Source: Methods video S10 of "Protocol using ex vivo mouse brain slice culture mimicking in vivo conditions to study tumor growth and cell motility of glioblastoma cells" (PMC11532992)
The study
The authors describe how to cut fresh mouse brains into 400 µm coronal slices, keep them alive on transwell membranes, inject fluorescent human glioblastoma cells in extracellular matrix gel into the cortex, and measure tumour growth and cell movement.

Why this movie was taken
It is one of a set of live-imaging movies of different tumour cell lines, used to illustrate tracking of single cells. The tumour cells stably express GFP (green), which marks the cells themselves; the brain tissue is not labelled. Single panel, green fluorescence only, attributed to an IncuCyte live-cell imaging system. The name of the cell line, any treatment, the frame interval and the scale are not stated for this movie. The protocol's usual schedule is one image every 2 h for 24 h, but the 25 frames here do not clearly match it.

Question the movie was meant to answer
Do individual tumour cells change position within the brain slice over time, and if so, how far and in what manner?

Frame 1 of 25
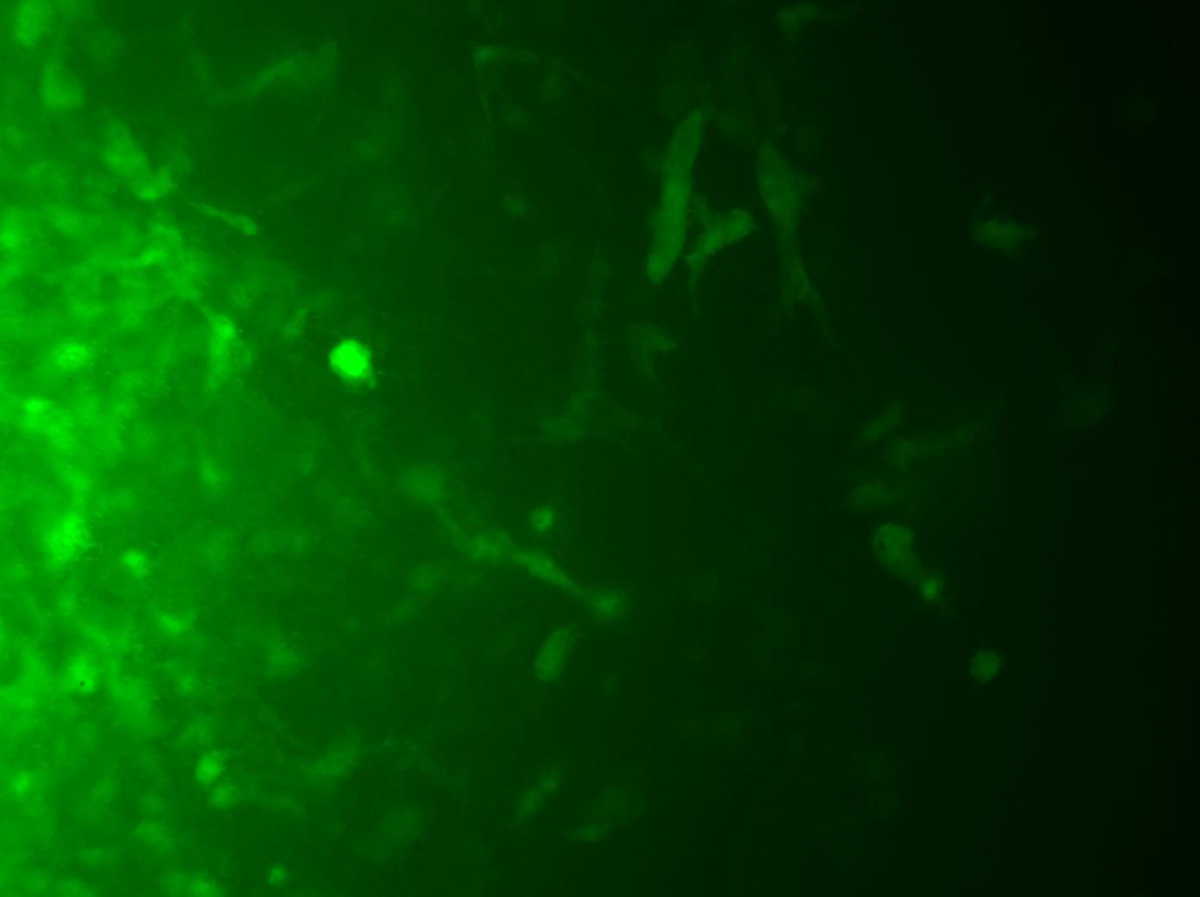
Human glioblastoma cells expressing GFP have been placed in a living slice of mouse cortex. They form a crowded deposit, probably the injected gel and its tumour mass, bordered by tissue where single cells lie apart. The neurons, glia, vessels and matrix around them are unlabelled, so the dark regions are probably packed tissue rather than empty space. In other studies, glioblastoma cells invade by extending a thin leading process along vessels, axon tracts or matrix, gripping through adhesions, then using actomyosin contraction to squeeze the nucleus and cell body forward. The movie asks whether individual cells here travel this way, and how far.

At the start, the population is already graded: cells overlap into a near-continuous glow in the mass, then thin out to scattered individuals. Many outlying cells are polarized, including long spindles, one with a forked tapering tail and others strung end to end as if sharing a track. These shapes suit migration, but one frame cannot show whether the cells crawled there or were spread by the injection. A few cells are compact; the very bright rounded one beside the mass, with a small protrusion, could be preparing to divide, weakly attached or dying. Blurred cells probably lie deeper in the slice.

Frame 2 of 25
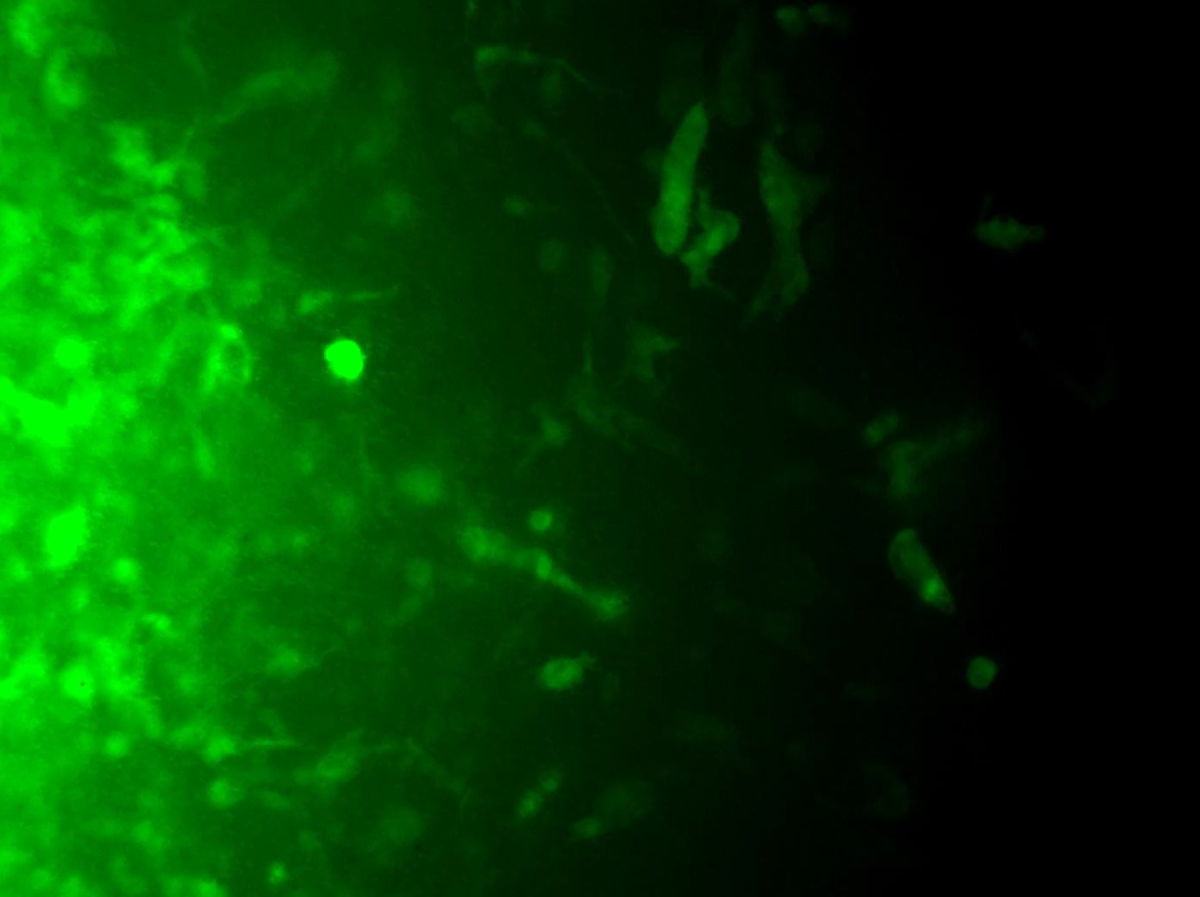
The outlying tumour cells are remodelling individually rather than drifting together. Most keep their place while their ends reshape, so the first step is protrusion and retraction, with little net travel. The long spindle pulled in one end while the other stayed put, and the fork-tailed cell lost its long tapering tail and now ends in short, splayed processes. Such shortening probably reflects actomyosin contraction and adhesion release. A compact cell near the chain shifted slightly and now bears a small protrusion, while the chain itself barely moved, perhaps because it is well anchored.

At the mass edge, a cell with a thin process directed outward now lies where none was clear. It could be the spindle that vanished nearby, but the frame gap is too large to link them. The very bright cell stayed almost fixed and lost its protrusion, becoming rounder, without dividing or fragmenting. The stronger overall contrast is probably an imaging or display change, not more GFP.

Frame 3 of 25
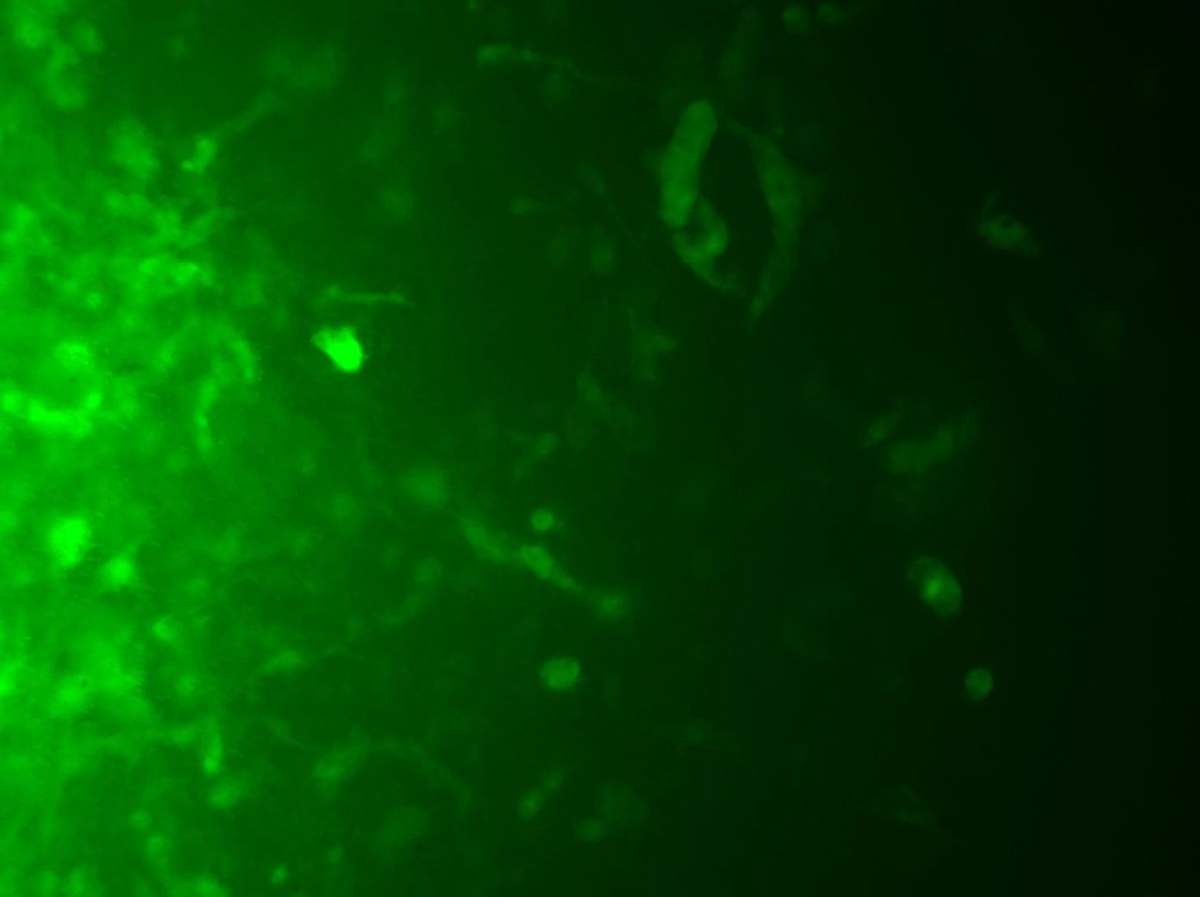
The tumour cells keep cycling between protruding and rounding, still with little net travel. The very bright cell at the mass edge is the clearest case: after rounding up, it has pushed out a broad, uneven protrusion toward the mass while its body stayed almost in place. This fits renewed actin-driven spreading and weakens the idea that it was about to divide, though large blebs in a stressed cell could look similar.

Farther out, the fork-tailed cell has drawn its splayed end back into a single taper, so its earlier tail loss was reversible. The neighbouring spindle shortened at its lower end, and the small cell beneath it curved into an arc, perhaps bending around an unlabelled obstacle or vessel. An elongated outlying cell became oval and shifted slightly, while the compact cell below the chain lost its protrusion. These cells change independently, arguing against slice drift alone. Near the mass, the thin outward process persists but its cell body has faded, possibly by moving out of focus.

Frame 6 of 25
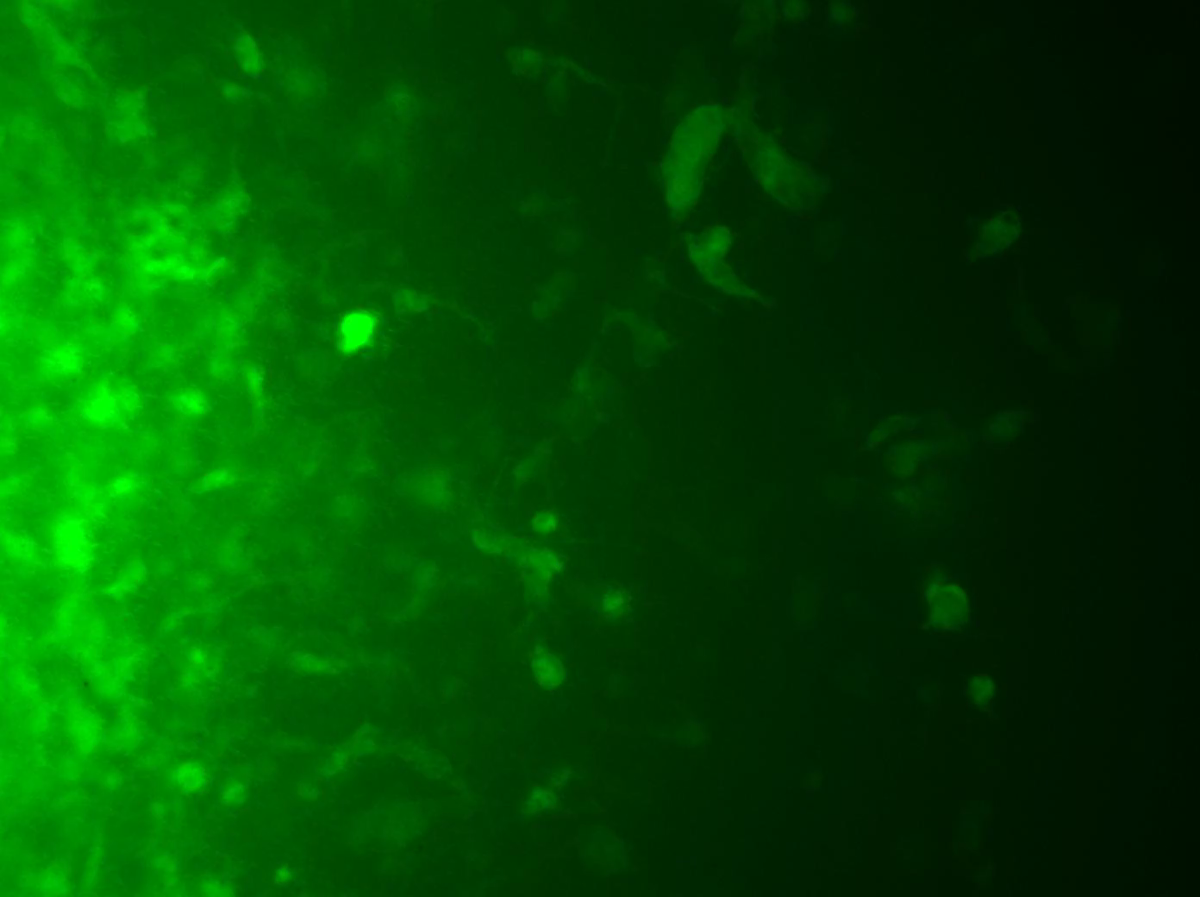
The clearest event so far is probably stepwise migration by one tumour cell at the mass edge. Its thin outward process was replaced by a rounded body at the process's far end, and then the cell extended a fresh process farther from the mass, which lengthened while the body nearly paused. This sequence fits protrusion, rapid actomyosin-driven movement of the nucleus and body, then renewed probing. It revises the earlier idea that the body merely went out of focus, although a different cell coming into focus cannot be excluded.

The very bright cell withdrew its broad protrusion and compacted, shifting only slightly outward. Farther out, the formerly fork-tailed cell progressively retracted its lower taper, leaving a blunt end opposite a tapered one, while the arc-shaped neighbour became a teardrop. The chain's distal cell pulled in its tip and sent out a short side branch, so that end was less firmly anchored than it had seemed.

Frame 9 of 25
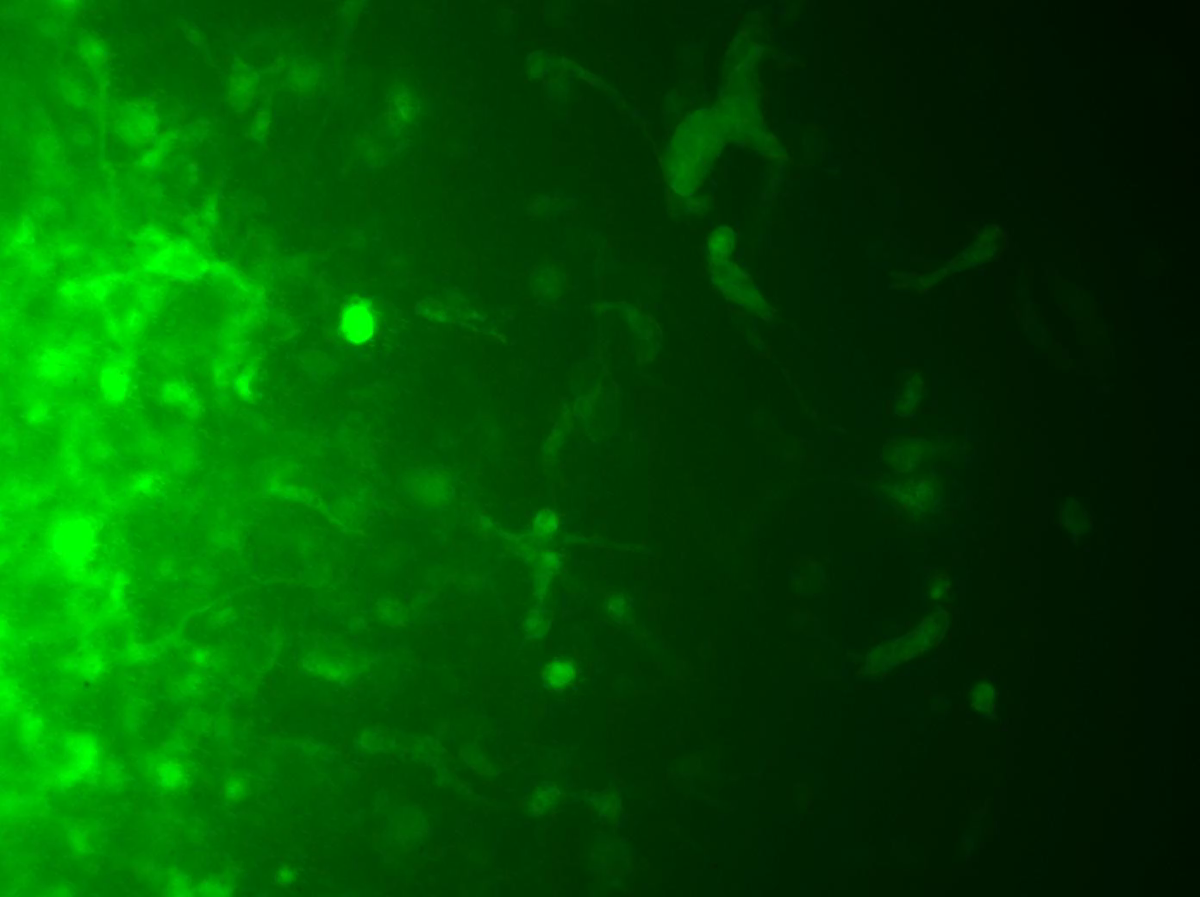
Several tumour cells have now turned shape change into travel, each on its own course. The clearest is at the mass edge: one cell first sent a thin process outward, then its body moved into the process's former path while the tip advanced again. This supports the process-first cycle inferred earlier, probably actin-driven extension followed by actomyosin pulling the body forward. Farther out, a small oval cell moved stepwise away from the mass, by more than three of its own diameters. The formerly fork-tailed cell shifted its bulk into its upper taper as its blunt lower end narrowed, so its earlier retraction probably marked the future rear. That taper now lies against the long spindle, so two cells share one Y-shaped outline.

Not all of this is outward invasion. Two distant cells elongated toward the mass; the nearer drew away from a small compact body it had overlapped, while the farther mainly extended a process, its body nearly fixed. The earlier edge migrant thinned and looks patchy, its tip little advanced, possibly squeezed, defocused or degenerating. The very bright cell stayed rounded and nearly in place, still undivided, while a pear-shaped cell below the chain also rounded up.

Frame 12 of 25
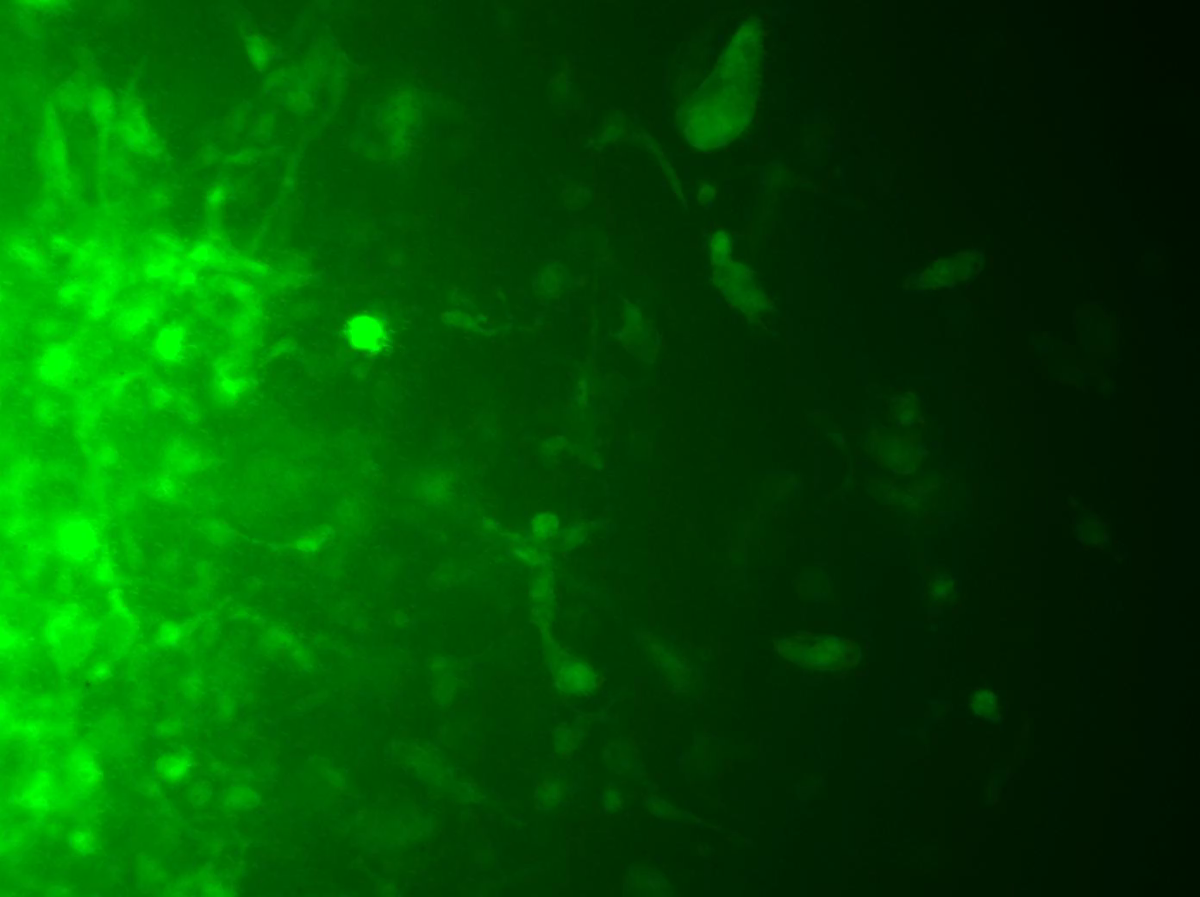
Polarity here is reversible, and travel can run toward the mass as well as away. The distant sausage-shaped cell kept moving toward the mass at an almost steady pace, about one body length in all, its front lengthening before the cell shortened. The farther cell's body also moved into its inward process, so the process-first cycle probably works in either direction, perhaps set by local tissue tracks.

The edge cell that had been moving outward did both: its body first advanced more than a diameter into its outward process, then rounded up and extended a thin process back toward the mass, shifting slightly that way. That fits loss of one actin-rich front and assembly of another. The patchy migrant stayed put but sent out a fresh, wavy process, making degeneration less likely.

Below the chain, the rounded cell re-spread and now appears joined to the chain's tip. The dim body beneath it is probably a neighbour, not a daughter, because it arrived with its own branched process while the rounded cell was still whole. The fork-tailed cell drew its last limb in against the long spindle. The resulting teardrop carries about as much GFP signal as both cells together, so it is probably two overlapping cells, though fusion cannot be excluded. The very bright cell, undivided, grew a spiky fringe.

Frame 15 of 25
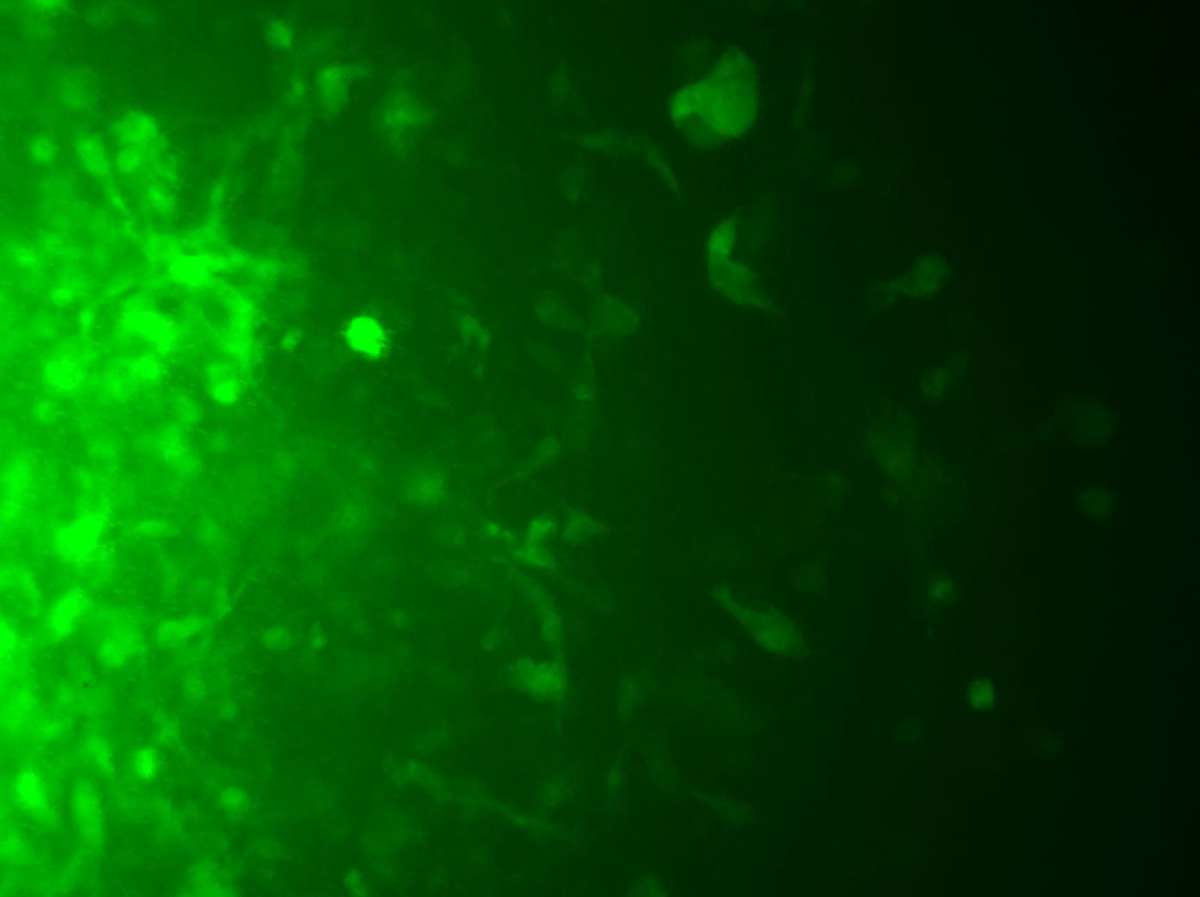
The tumour cells keep converting a new front into travel, and several of these moves now lead toward or into the mass. The edge cell that had reversed followed its thin inward process: its body made one large, fast step along it, about three of its diameters, then became hard to separate from the mass. The reversed process therefore served as a working front, probably with actomyosin pulling the body behind it. The sausage-shaped cell also kept travelling inward but turned, its narrow front now pointing obliquely and its bulk trailing, so any track it follows probably bends or branches. The farther inward-moving cell advanced, then paused with its process still extended.

Other cells changed shape without clear travel. The teardrop pair drew in its taper; its brighter part pushed out a side lobe, and a dimmer flank, probably the partner cell, came into view beneath that lobe. The patchy migrant shortened its wavy process into small branches. At the chain's tip, the bulky cell body swung across quickly and then held, suggesting it is still tethered. The very bright cell remains fixed and spiky, undivided, with no outright fragmentation.

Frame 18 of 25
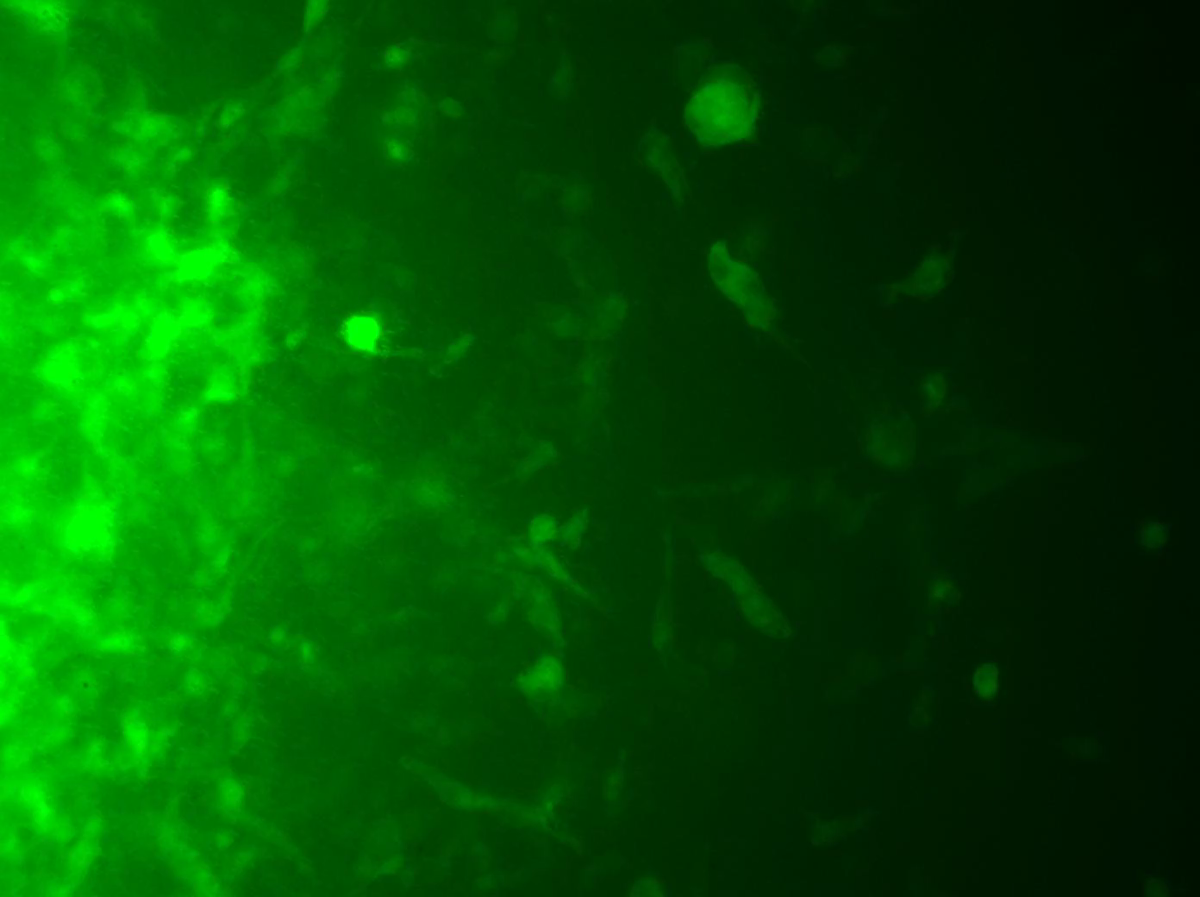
Process retraction, probing and travel continue side by side, but some movement now looks different from the process-first cycle. A small rounded cell at the outer edge of the field paused, then moved roughly two body diameters away from the mass while staying compact. Its leading process may be too thin or out of focus, or it may be squeezing forward with blunt, amoeboid-like protrusions. Beside it, a dim rounded cell stretched abruptly into a broad cone, so compact shapes are temporary here too.

The patchy migrant gathered into a compact body with a thin thread toward the very bright cell, then became a spindle edging that way. Its survival and repolarization argue further against degeneration. The thread now appears to reach the bright cell, but contact, and which cell made it, remain unproven.

The sausage-shaped cell's bulk flowed into its oblique front, while the farther inward-moving cell stalled and put out a thin process away from the mass. The teardrop pair absorbed its lobe and rounded into one compact outline, without dividing, while its dimmer flank swept just over halfway round it. The two cells are probably turning about each other. Inside the mass, radiating cells lost their star-like arrangement, showing that crowded cells also rearrange.

